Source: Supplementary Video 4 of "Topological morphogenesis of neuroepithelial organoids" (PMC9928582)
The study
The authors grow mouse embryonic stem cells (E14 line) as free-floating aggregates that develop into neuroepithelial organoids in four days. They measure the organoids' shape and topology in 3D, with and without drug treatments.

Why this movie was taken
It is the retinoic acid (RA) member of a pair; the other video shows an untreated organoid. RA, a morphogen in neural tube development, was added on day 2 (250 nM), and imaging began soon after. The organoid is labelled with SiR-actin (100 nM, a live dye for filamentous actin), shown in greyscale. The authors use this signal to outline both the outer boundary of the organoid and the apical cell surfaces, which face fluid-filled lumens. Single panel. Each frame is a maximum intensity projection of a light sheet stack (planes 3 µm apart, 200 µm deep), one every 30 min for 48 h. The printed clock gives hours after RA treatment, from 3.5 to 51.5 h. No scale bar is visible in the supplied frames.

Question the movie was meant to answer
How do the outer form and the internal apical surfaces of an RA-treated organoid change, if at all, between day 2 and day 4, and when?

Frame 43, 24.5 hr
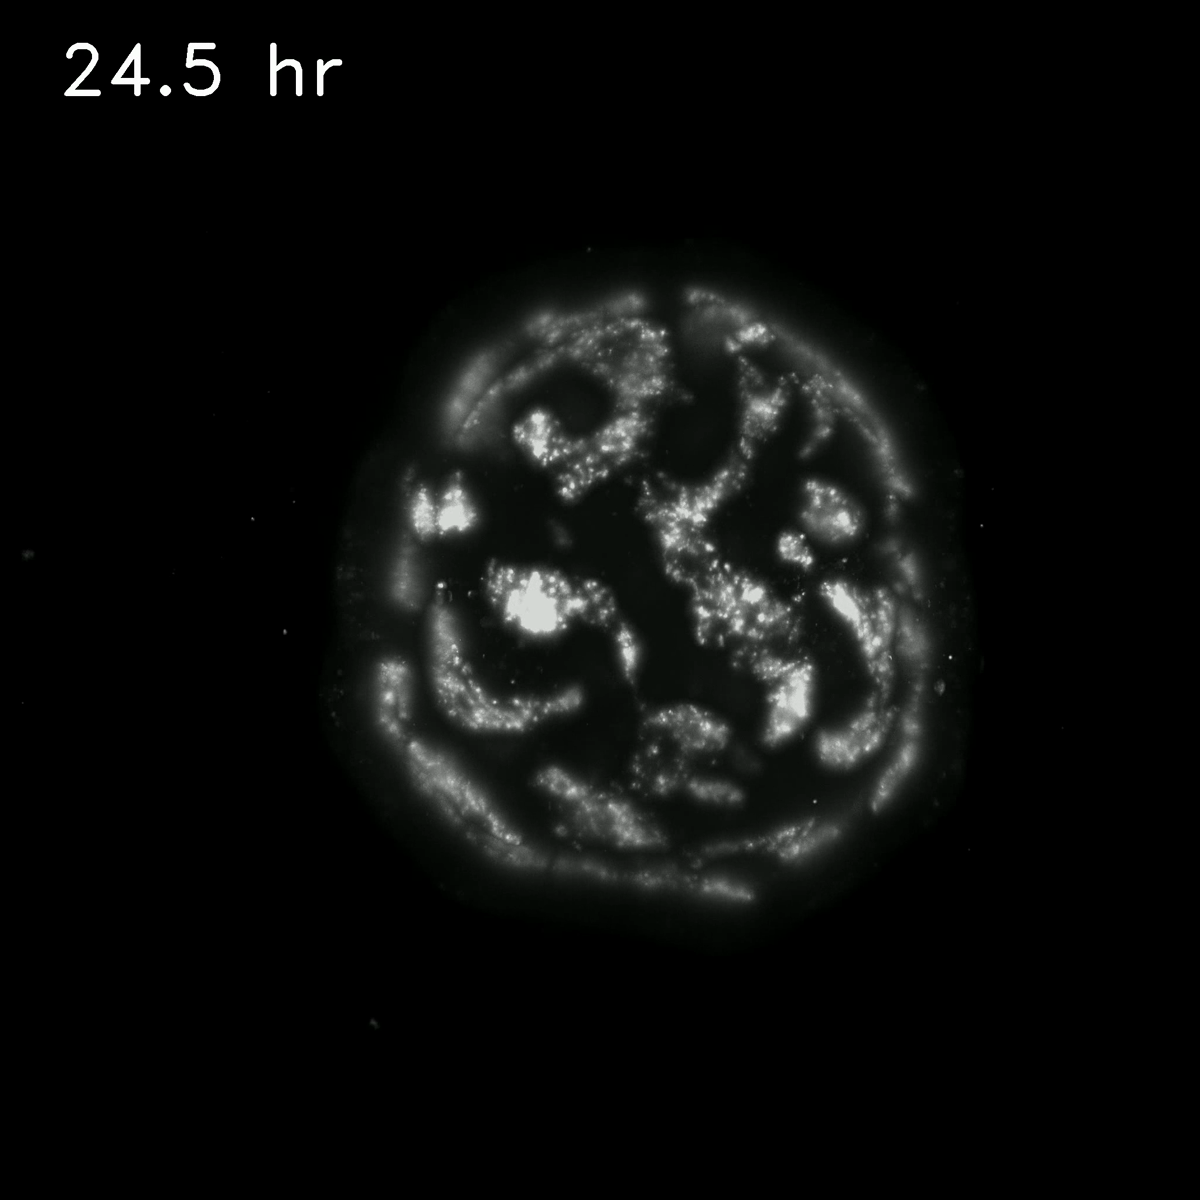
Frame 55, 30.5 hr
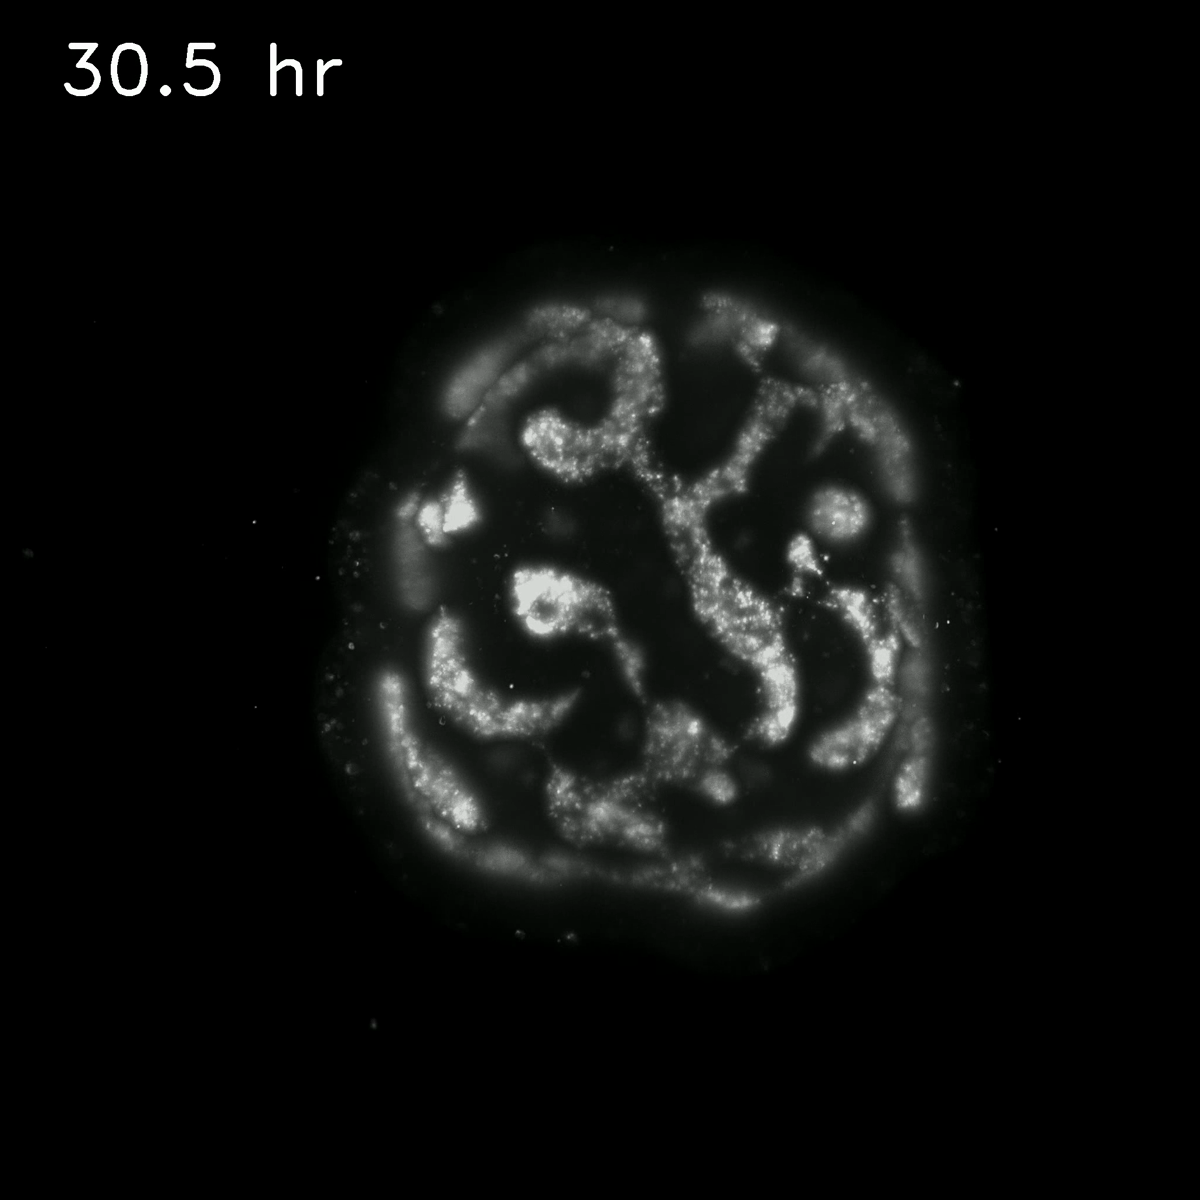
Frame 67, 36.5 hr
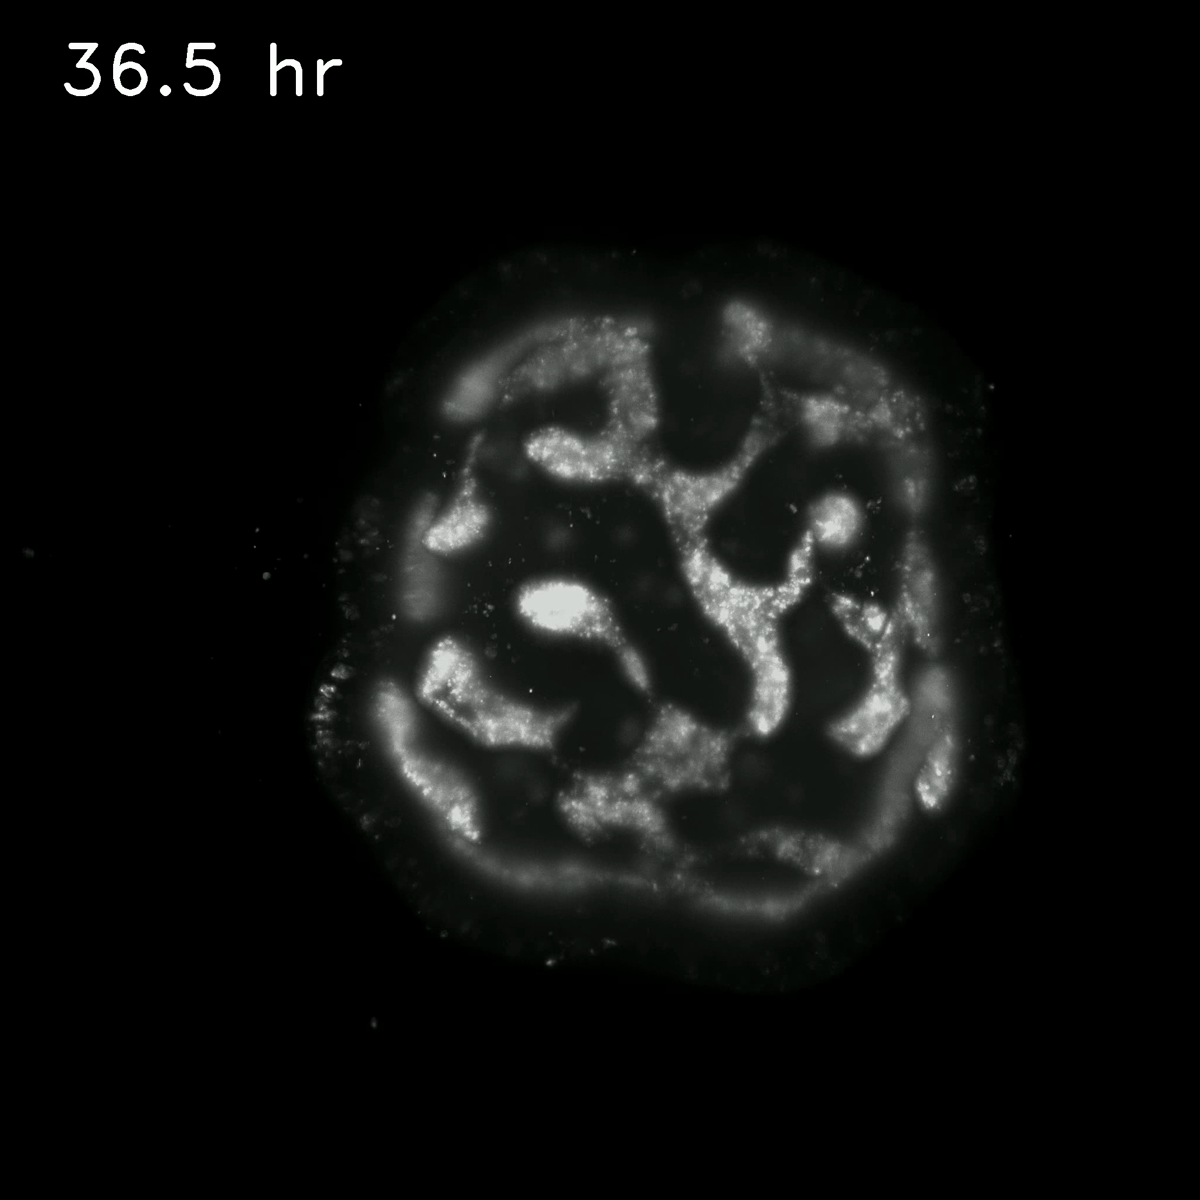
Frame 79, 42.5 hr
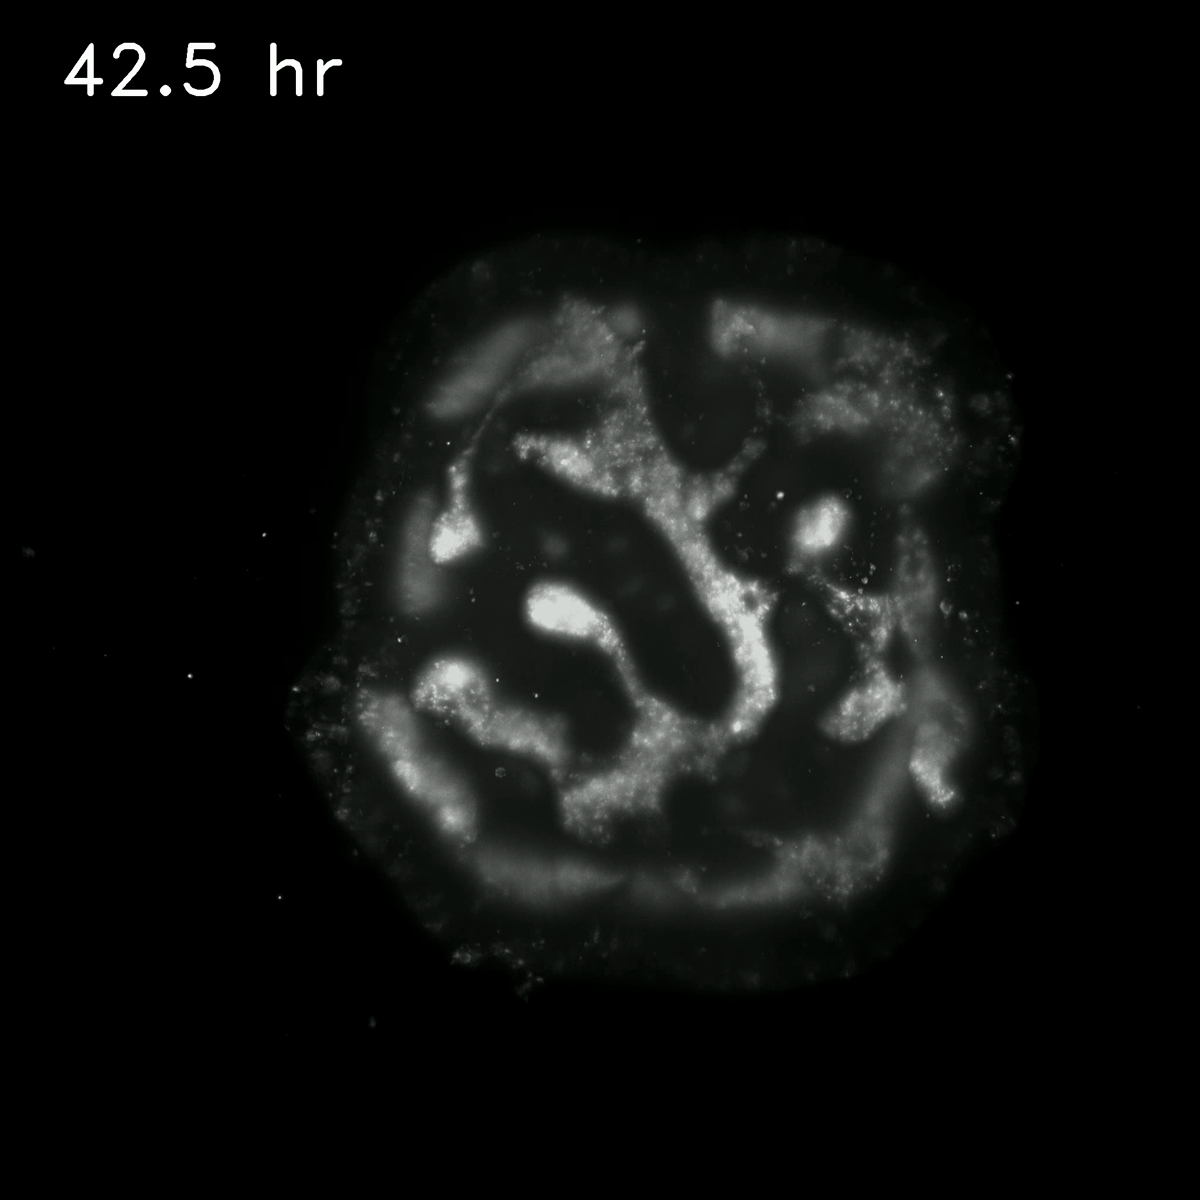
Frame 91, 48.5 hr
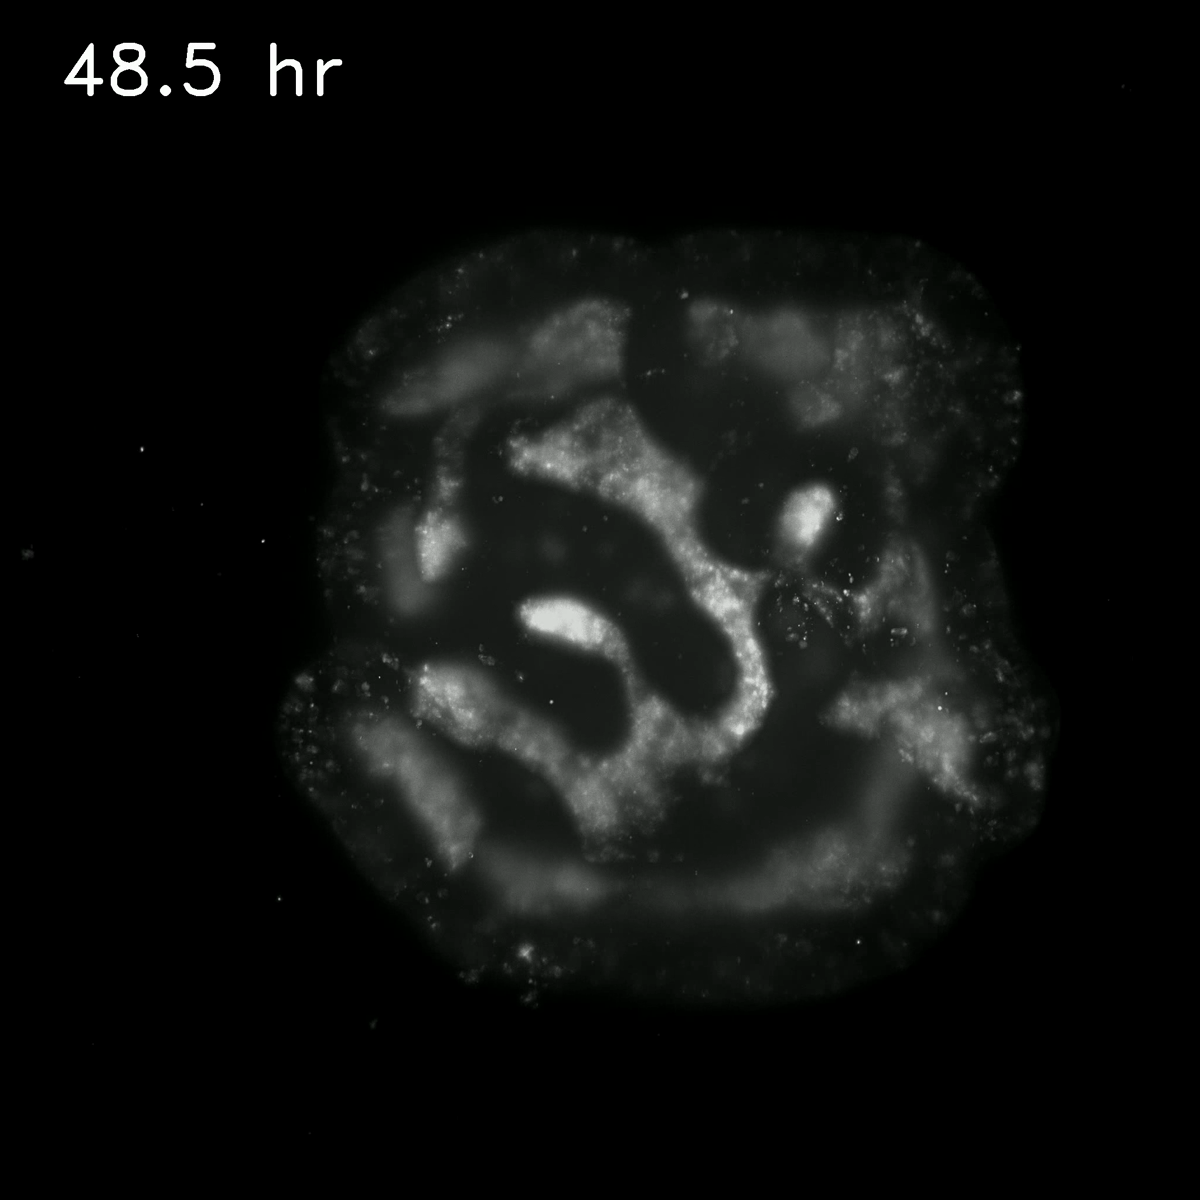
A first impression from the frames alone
Gaps between peripheral apical tracts seem to foreshadow where the outer surface indents. Seen: the gap between the two upper peripheral tracts is clear by 24.5 h, before the shallow dip above it. The flank notches also lie roughly opposite breaks in the peripheral tracts. Inference: each peripheral apical surface may organise a patch of epithelium that bends as a unit, so the boundary between two apical domains becomes a basal cleft. Internal topology would then act as a prepattern for outer form. The top gap is old yet its dip stays shallow, so a gap alone does not set cleft depth.

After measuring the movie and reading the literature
Do inner gaps foreshadow outer clefts?
In one retinoic-acid-treated neural organoid, only one of three outer notches (the top, shallow one) clearly appeared hours after the gap between inner cell surfaces beneath it, and several early gaps gave no deep cleft, so inner gaps are not shown to predict outer form.

Neuroepithelial organoids treated with retinoic acid become lobed by day 4. The first reader proposed that gaps between apical (lumen-facing) tracts near the surface foreshadow where the outer surface indents. The tests that would settle this, 3D gap and curvature maps in several live RA organoids or cutting a tract, could not be run. The one I could run around the whole rim came out against prediction: gaps at 24.5 h do not predict concavity at 50 h (r=0.02-0.06, p>=0.30).

Of the three named sites, one clearly shows gap before dip. At the top, the gap forms at about 18-21 h and is clean by 24.5 h. The outline above stays smooth, at most 0.4% of the radius until 27 h, then reaches 2.4-3.8% by 36 h. The smooth outline over a plain gap argues against glow faking this order. The dip is shallow, though, no deeper than the largest late irregularity in the untreated organoid (3.9-4.8%).

The right flank fits partly. A break is visible by 24.5 h and the notch deepens after about 37-40 h to about 14%, but slight flattening was there from the start and the gap is not dark when the notch is deepest. The left flank goes the other way: its dip is measured at 18-20 h, before the band beneath it dims, though by eye both are small and early.

The two strongest early gaps filled in and ended over shallow dips. Outline concavity at 18 h already predicts concavity at 50 h (r=0.56-0.66, p<=0.031), and early concavity weakly predicts late gaps (p=0.04-0.12). These are uncorrected tests on one organoid. The rim-wide test also missed a late same-time match that surface-normal sampling shows, with 3 of 4 deep notches within 3 degrees of a gap after one caused by debris is excluded, so its null is weak.

The untreated organoid has early gaps but no cleft near 14%, so a gap alone is not enough there. No second live RA organoid was available.

The source already draws the static arrangement: day-4 RA lobules, each around its lumen, with boundaries meeting the surface clefts. In the text and figures I opened I found no time order or outer curvature. Pancreatic organoids with suppressed outer branching kept their lumen network, which does not test this idea.

What is left as new is the order at one site. That late clefts lie at lobule boundaries is known; that early gaps place them is untested, and I give it about 20%.

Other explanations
1. Common early lobulation: outline and tracts are partitioned together from about 18 h with no inside-to-outside order. For: concavity at 18 h predicts concavity at 50 h (r=0.56-0.66); left flank. Against: the top stays smooth until 27 h after its gap appears; early outlines may carry imaging error. About 40%; compatible with the lobulation account.
2. Outer clefts drive gaps. For: concavity at 24.5-32 h to gap at 50 h, r=0.22-0.32, p=0.04-0.12; left flank. Against: the top. About 15%.
3. Chance matching among many gaps and dips. For: rim-wide nulls; peak matching p=0.24 and 0.36. Against: 3 of 4 deep late notches near a gap, though picked afterwards. About 25%.
4. Imaging: a low threshold on haze can bulge over bright tracts and give false dips over gaps, and maximum projection mixes depths. For: early dips of 1-3%; the weak same-time match in the untreated organoid. Against: no dip over the clear top gap at 22-27 h at any threshold; late right and left notches are plain by eye. Likely for part of the early signal, not the late notches.

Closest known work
Nearest: PMC9928582 (opened, source): same lobule and cleft arrangement at day 4. Left as new: only the time order at one site (top), in one organoid. PMC12807866 (opened, passages; pancreatic organoids): osmotic compression reduced outer branching but left lumen occupancy and network length comparable; same question of direction, different tissue, no gap-to-cleft mapping. PMC10646563 (opened, passages; human telencephalic organoids): Matrigel brings early budding and rosettes with large lumens; no gap-to-cleft mapping in the passages read. PMC12390842 (opened, passages; live brain organoids): lumen number and fusion in 3D; outer clefts not related to lumen gaps in the passages read. PMC6205811 (not opened, abstract only): initial tissue shape controls rosette number, the reverse direction.

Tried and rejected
Maximum-gradient outline: failed before about 35 h. Shoulder-based dip measure: fails on slopes such as 150 deg and its correlations were cut off; replaced by hull depth and band-passed radius. Frames before about 15 h: outline unreliable; debris at the lower edge gives false depths near 262 deg early and a false notch near 246 deg late. Peak matching was returned only for gaps at 18 h (mean distance 6.8 deg, p=0.24) and 24.5 h (8.5 deg, p=0.36) before the output was cut. 3D registration not possible: the rendered movies have a different clock and orientation.

